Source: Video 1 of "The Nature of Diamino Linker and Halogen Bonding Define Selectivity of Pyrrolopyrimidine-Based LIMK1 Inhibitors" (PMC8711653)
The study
The authors synthesise variants of a known pyrrolopyrimidine inhibitor of LIMK1 and LIMK2, kinases that phosphorylate the actin regulator cofilin. They measure kinase inhibition, model binding by docking, and test selected compounds on cultured cells.

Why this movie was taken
It belongs to the cell migration test. Confluent C6 cells (a rat glioma line) in a 24-well plate were scratched through the middle of the well to make an artificial wound, and wells were left untreated or given one of six compounds (1, 22, 23, 24, 25 or 26). The file has no caption or printed label, so which condition this is remains unsure; untreated control or compound 1 are possibilities. Single panel, phase contrast, 10x objective, no fluorescent marker; cells kept at 37°C and 5% CO2. The methods state one image every 10 min for 24 h, but the movie shows no clock or scale bar, and its frame count does not match that schedule, so the time span is unsure.

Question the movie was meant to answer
How do the cells beside the scratch behave over time, and how does the cell-free gap change, if at all?

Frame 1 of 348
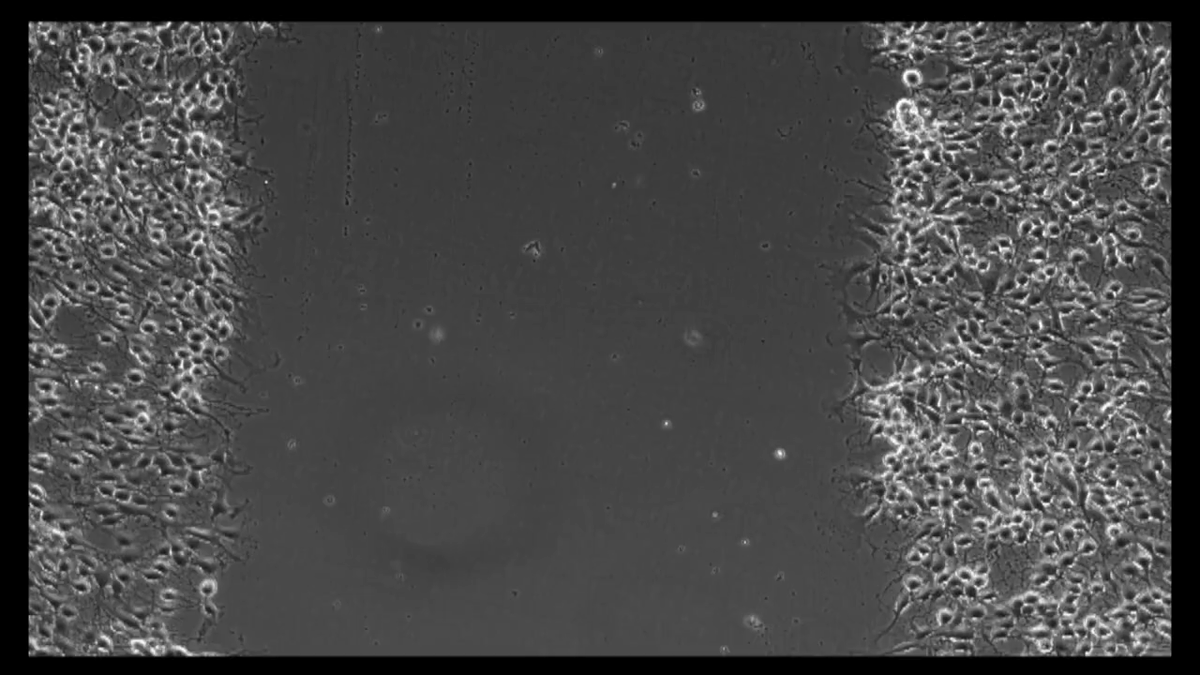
C6 glioma cells fill both flanks of a scratch, and the strip between them has been stripped of cells, so the edge cells now have neighbours on one side only and open substrate on the other. Glioma cells usually crawl as loosely connected individuals rather than as a tight epithelial sheet. Actin polymerisation pushes the front forward, new adhesions grip the substrate, and myosin contraction draws the body after it. Cofilin keeps this going by severing old filaments and recycling actin; LIMK1 and LIMK2 switch cofilin off by phosphorylating it. Blocking LIMK should therefore disturb actin turnover, and the assay asks whether that alters how cells enter the gap. Whether this well received an inhibitor is unknown.

At the start the gap is essentially empty, holding only scattered debris and a few rounded, probably detached cells. Behind the margins, the cells are densely packed, many of them compact and phase-bright, with spindle-shaped cells and fine processes between them. Margin cells already extend thin, branched processes and some flattened, phase-dark fronts into the gap. These are probably early exploratory protrusions, although some could be retraction fibres or torn processes left by the scratch; a single frame cannot show whether they are advancing.

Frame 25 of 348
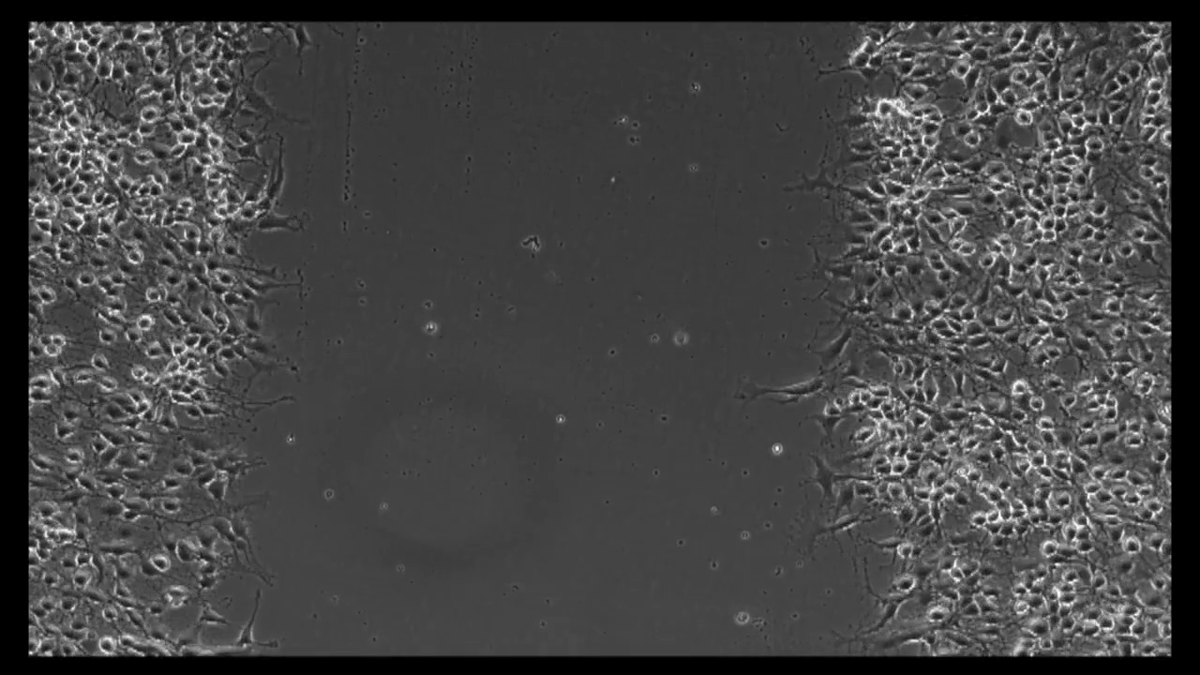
The margin cells have begun to crawl into the gap, so at least some of the early processes were working protrusions rather than torn remnants. On both flanks, edge cells have elongated roughly perpendicular to the wound, and their tips and some cell bodies now lie beyond the starting margin. Marks on the cleared substrate slide slightly along the wound but hardly across it, so stage drift cannot account for this advance. The clearest case is a branched cell on the right flank: it stretches outward progressively and now leads as a long spindle with its tip well ahead of its neighbours.

The ragged front, with single leaders between lagging stretches, fits loosely coupled glioma migration. Open space on one side probably lets the cells polarise, with actin assembly and fresh adhesions stabilising protrusions there while crowded neighbours restrain the rear. Cells behind the margin shift and rearrange but stay densely packed. Most of the gap remains open, and this early motility alone cannot reveal whether LIMK is inhibited.

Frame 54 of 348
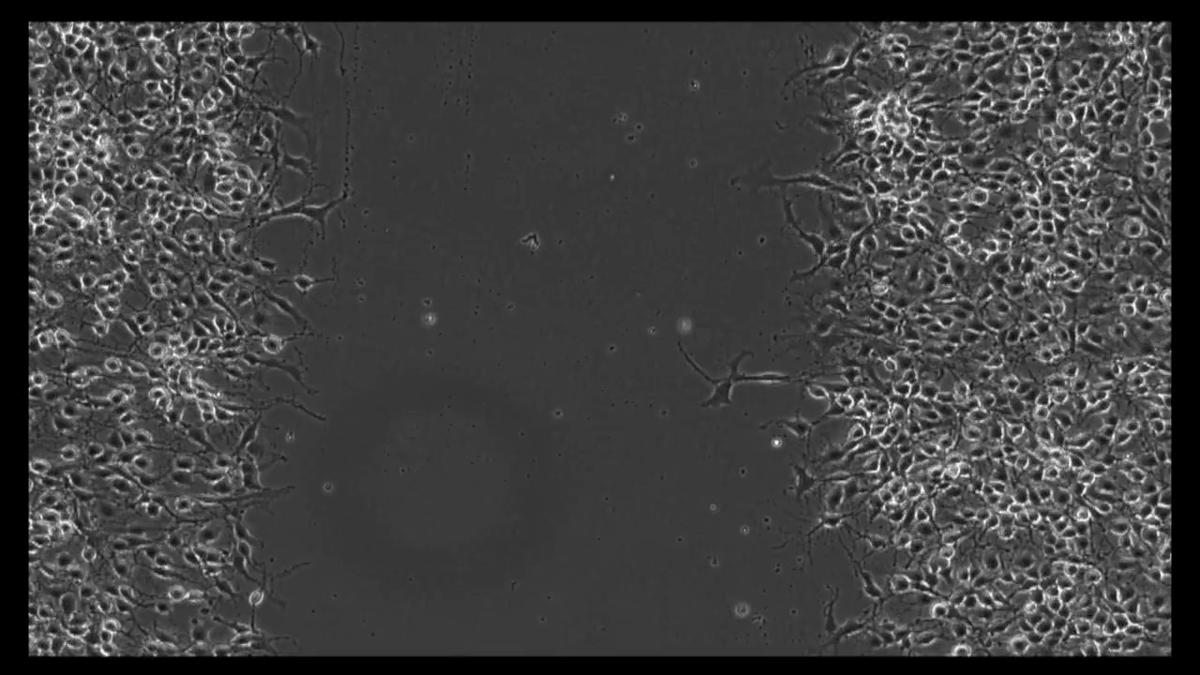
Both margins now advance along most of their length, by about a cell width, while a few leaders pull much further ahead. The leader on the right flank first extends as a spindle, then its front splits: one long, thin process reaches further into the gap and shorter arms spread from the cell body, while a narrow tail still runs back to the margin. Competing protrusions are common in mesenchymal-type migration. Myosin contraction and adhesion release probably lag at the rear, so this cell stretches before it detaches.

More cells now join in. A second right-flank cell sends out a long process with a broadened, phase-dark tip, probably a lamella, and a left-flank cell stretches to a line of marks on the cleared substrate. Nearby, a rounded, phase-bright cell moves just beyond the margin and puts out fine processes, suggesting it is attached and alive.

Behind the edges, cells still jostle in dense packing, without coordinated sheet movement, so the broad advance probably sums many individual steps. LIMK status remains unresolved.

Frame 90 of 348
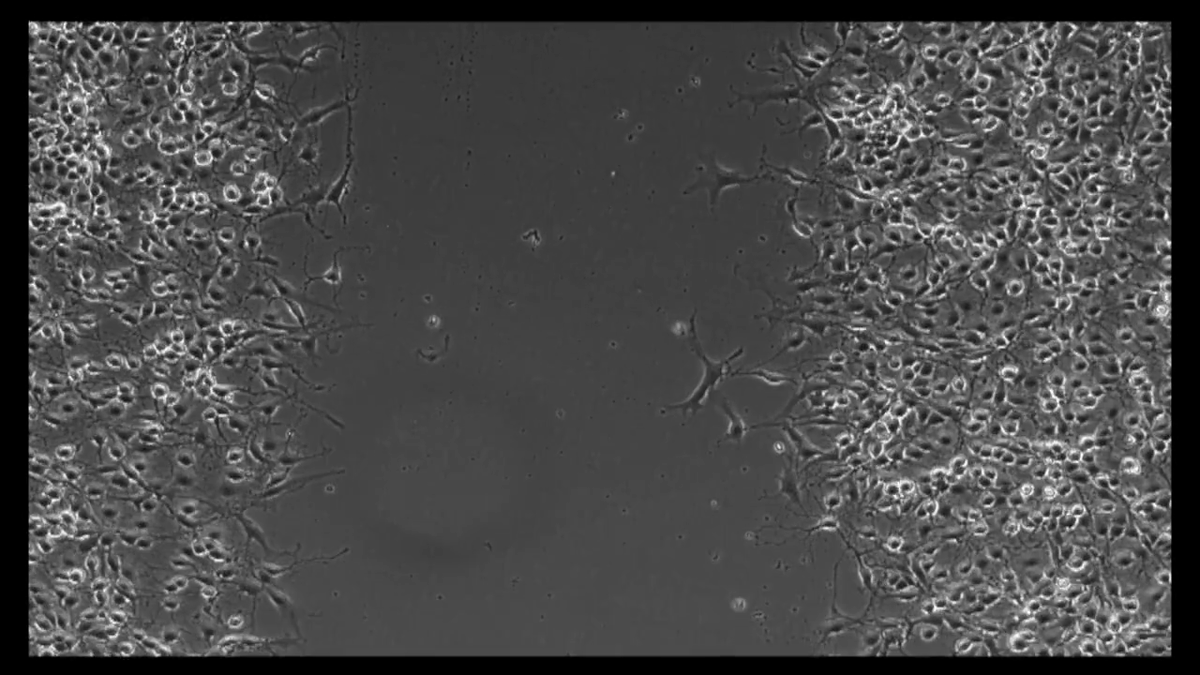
Leading cells now bring their bodies forward, not just their processes. The second right-flank leader shows this best: its cell body travels along the process it had sent out and now sits well inside the gap, star-shaped, with a thin tail to the margin. Its front adhesions evidently hold while contraction, probably by myosin, pulls the body up. The first leader gains little ground. It becomes thicker and multipolar, perhaps because competing arms pull against one another, while spindle-shaped cells move up behind it.

On the left flank, cells reaching the line of marks extend along it rather than crossing, possibly guided by a scratch groove or residue. The formerly rounded cell there advances and elongates, confirming it is alive. A small, isolated cell or fragment appears in the gap, more likely settled from the medium than migrated from an edge.

Behind the right edge, some cells align in short streams toward the wound, a local order but not sheet migration. The gap remains wide.

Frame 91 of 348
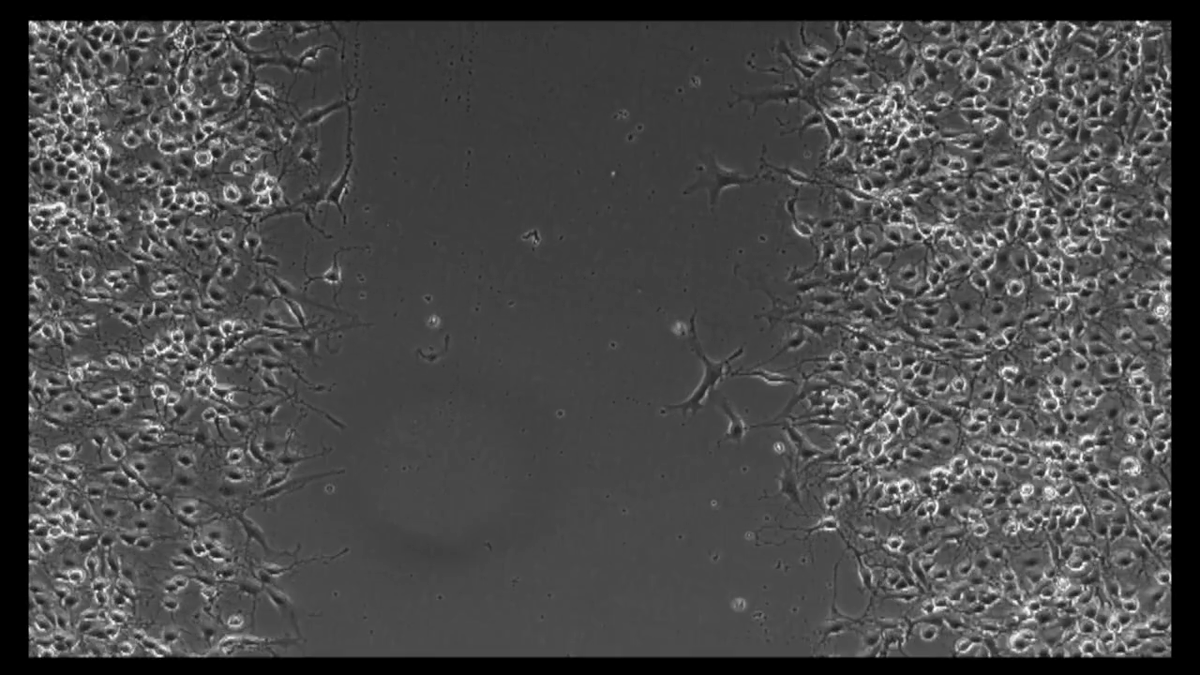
The cells show nothing new here, because this frame repeats the preceding image, with only slight sharpness differences from compression. Both right-flank leaders therefore keep the same star-shaped or branched outline, the left-flank cells still lie along the line of marks, and the dense cells behind both margins hold their positions.

The lack of change is not a pause in migration and says nothing about whether adhesions are holding or turning over. Crawling of this kind has shown its net movement only across tens of frames here. This step also adds nothing about whether LIMK is inhibited.

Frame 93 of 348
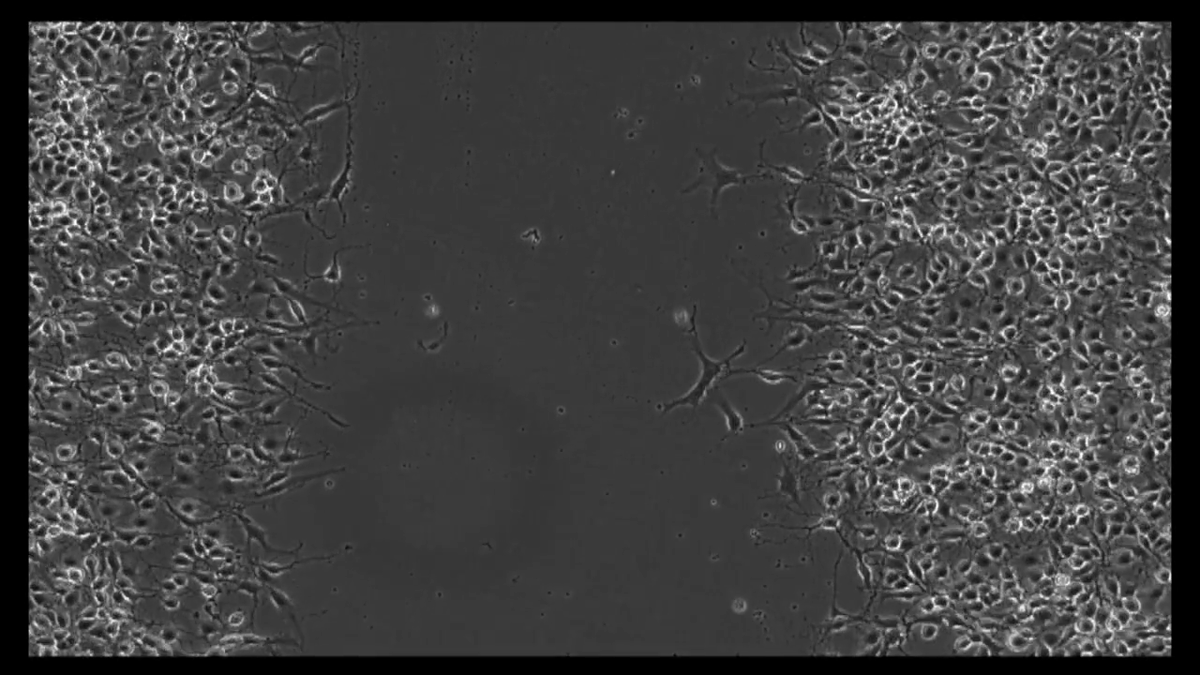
The cells keep remodelling locally, but the invasion front gains almost no ground. Behind the right margin, crowded cells shift by less than a cell width and change outline, with no shared direction toward the wound. This fits neighbours jostling as contacts and adhesions turn over, though slightly crisper contrast now exaggerates some of the difference.

In the gap, both right-flank leaders keep their long arms, so their main adhesions probably still hold. The small cell beside the multipolar leader looks somewhat more elongated, and one left-flank process reaches a little further out, consistent with continuing actin-driven protrusion without matching body movement. The isolated, curved object in the gap keeps its bend and position, so it behaves more like a settled fragment than a crawling cell.

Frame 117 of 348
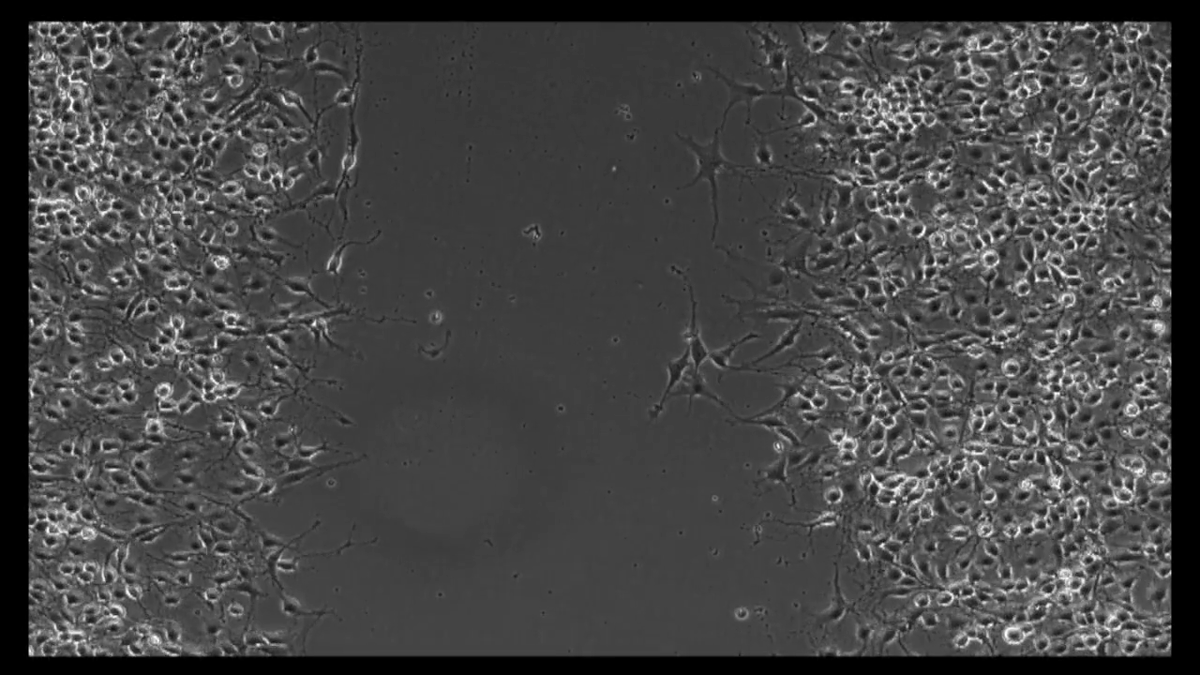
The front advances mainly by recruitment: follower cells catch up with the leaders, while the leaders themselves gain little ground. On the right flank, spindle cells close in on the multipolar leader until several bodies and arms form a small, loose cluster. The leader itself resolves into two bodies joined at a narrow waist. No rounded stage precedes this, so they are more likely overlapping cells coming apart than daughters of a division. A rounded, refractile body that has lain in the gap since the start now sits against the upper arm and stays distinct there, so it is probably debris or a dead cell held by the leader's adhesions rather than a recruit. The second leader sends long processes parallel to the wound, so its polarity is not locked toward open space. Above it, another margin cell spreads a branched front.

On the left flank, cells still string along the line of marks, supporting contact guidance. The formerly rounded cell, however, sends a process past that line, so it is not a strict barrier. Other left-flank processes lengthen or fork, showing active actin-driven protrusion.

Behind the margins, cells exchange positions without sheet movement. The isolated object stays put, and the gap remains wide.

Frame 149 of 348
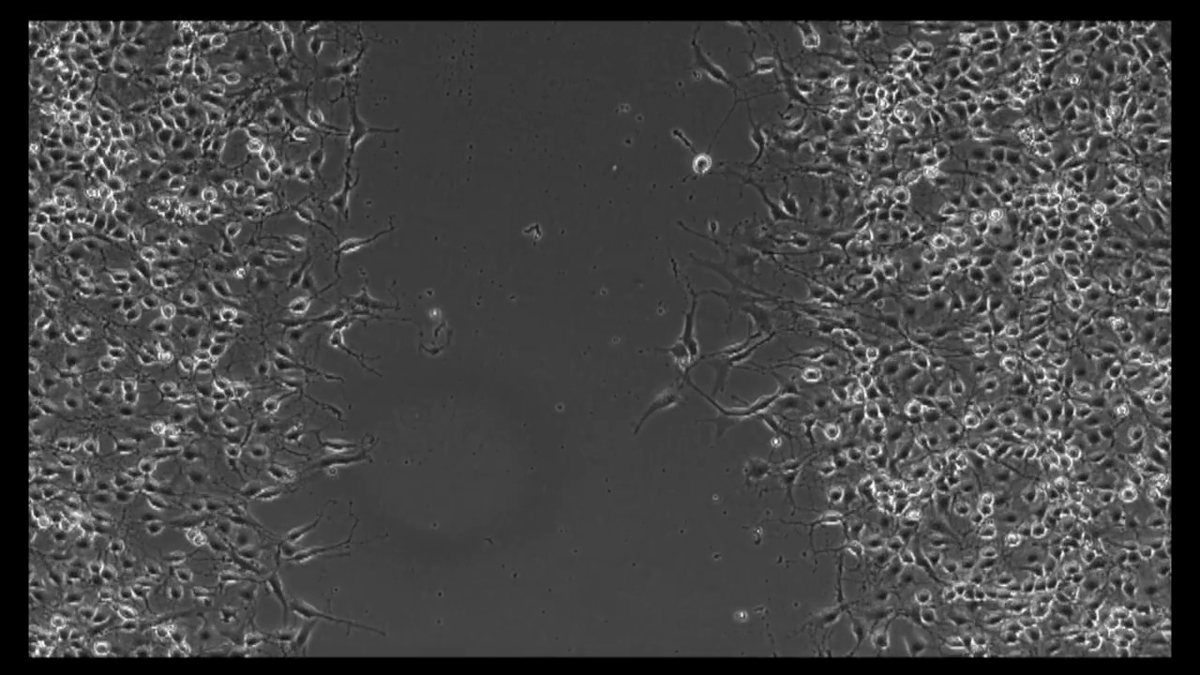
The second right-flank leader abruptly gives up its spread shape. It keeps a broad, concave body and long arms for most of the interval, then within a few frames becomes a compact, phase-bright sphere at the same place. Fine strands still radiate from it, and a small remnant stays where an upper arm ended, so some adhesions probably persist as retraction fibres. Mitotic rounding is the likeliest explanation: adhesions disassemble while cortical actomyosin tension and osmotic swelling round the cell. Detachment or early death would look similar, and only a later division or blebbing can tell.

Elsewhere, invasion continues. The loose cluster around the first leader opens out, with one spindle pointing further into the gap and others stretched back toward the margin. Between the two leaders, flattened cells spread broad, phase-dark lamellae. On the left flank, more processes cross the line of marks, including one nearly perpendicular to it, weakening the guidance idea. The gap narrows unevenly, with the right margin gaining ground along about half its length and the left along less.

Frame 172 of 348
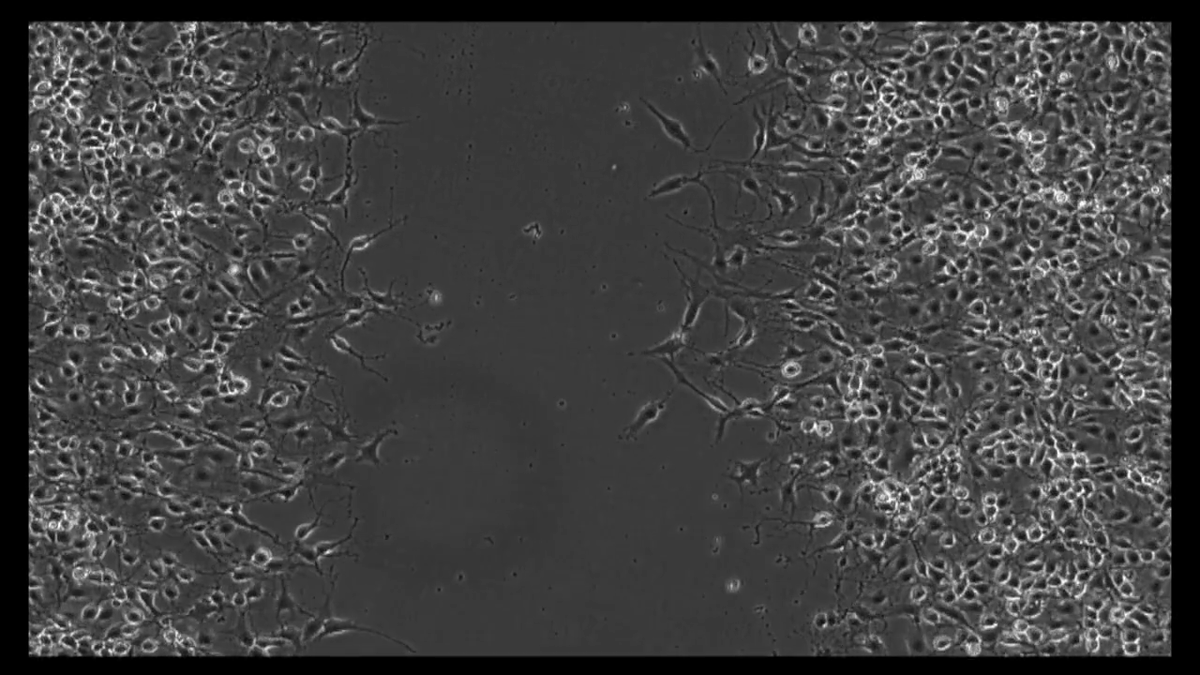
The rounded leader was in mitosis: it divides, settling the question from the last note in favour of mitotic rounding over death or detachment. The sphere becomes a tight pair, then the daughters rapidly flatten and stretch into a V, still touching at one end. They part more slowly into two separate spindles, both pointing into the gap. After cytokinesis, each probably rebuilds adhesions and actin-driven protrusions, perhaps guided by the retraction fibres left on the substrate.

A marginal cell between the two leaders also rounds up and then gives way to small paired profiles, probably a second division, and a rounded cell behind the margin becomes a doublet. Proliferation therefore adds cells at the front, so gap narrowing cannot be read as migration alone.

The outermost spindle of the first leader's cluster loses its link to the group and shortens, consistent with rear release. On the left flank, a star-shaped cell emerges, but the gap remains wide. Successful division does not reveal LIMK status.

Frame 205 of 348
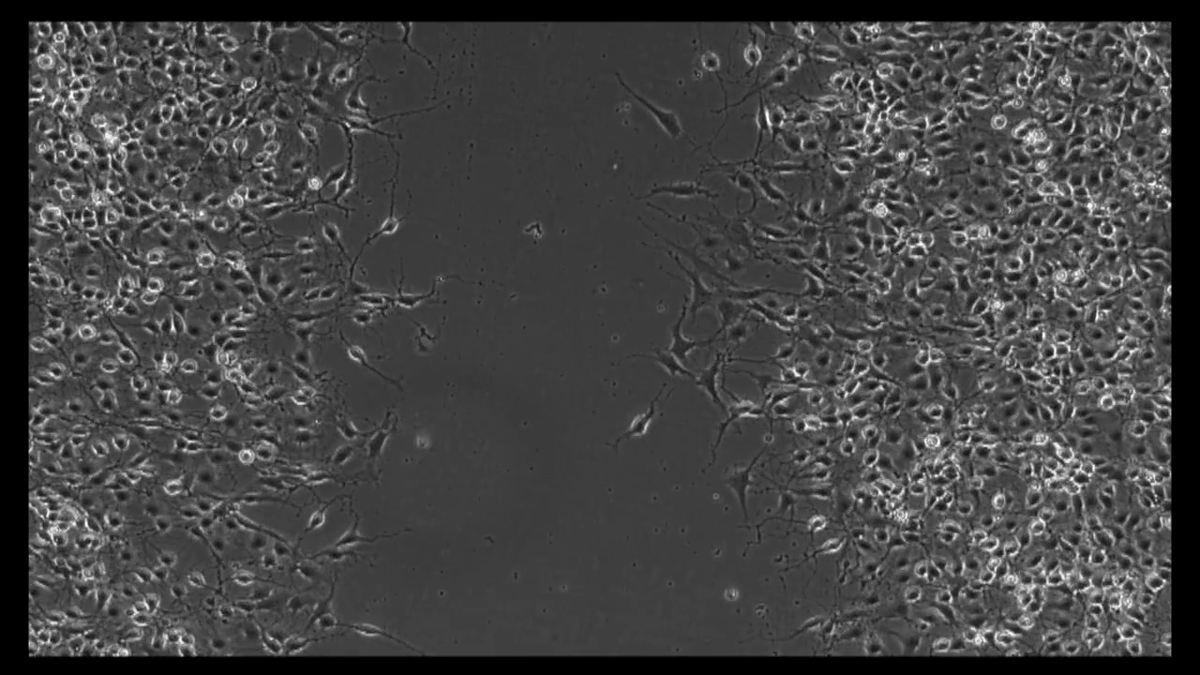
Leading cells keep migrating, but on the right flank their paths diverge, so motility turns into little net advance there, while the left margin moves forward along more than half its length. Of the two spindles that appear to be the divided leader's daughters, one moves slightly further into the gap and stretches a long front process, while its sister gains almost no ground and swings toward a direction more perpendicular to the wound. Sisters probably re-establish polarity independently after division. The spindle that broke from the first leader's group also stays nearly in place, with thin processes at both ends, so losing its tether did not speed it up. The cluster it left spreads into flat, phase-dark cells joined around open spaces, favouring adhesion over advance.

On the left flank, one cell body slides along its process and sends a long arm parallel to the wound; the star-shaped cell also elongates along the edge. Other processes extend into the gap.

Behind the right-flank cluster, a cell that had been rounded since before this interval becomes a tight doublet, most likely a late division. Other rounded cells appear and disappear behind both margins, probably including ongoing divisions.

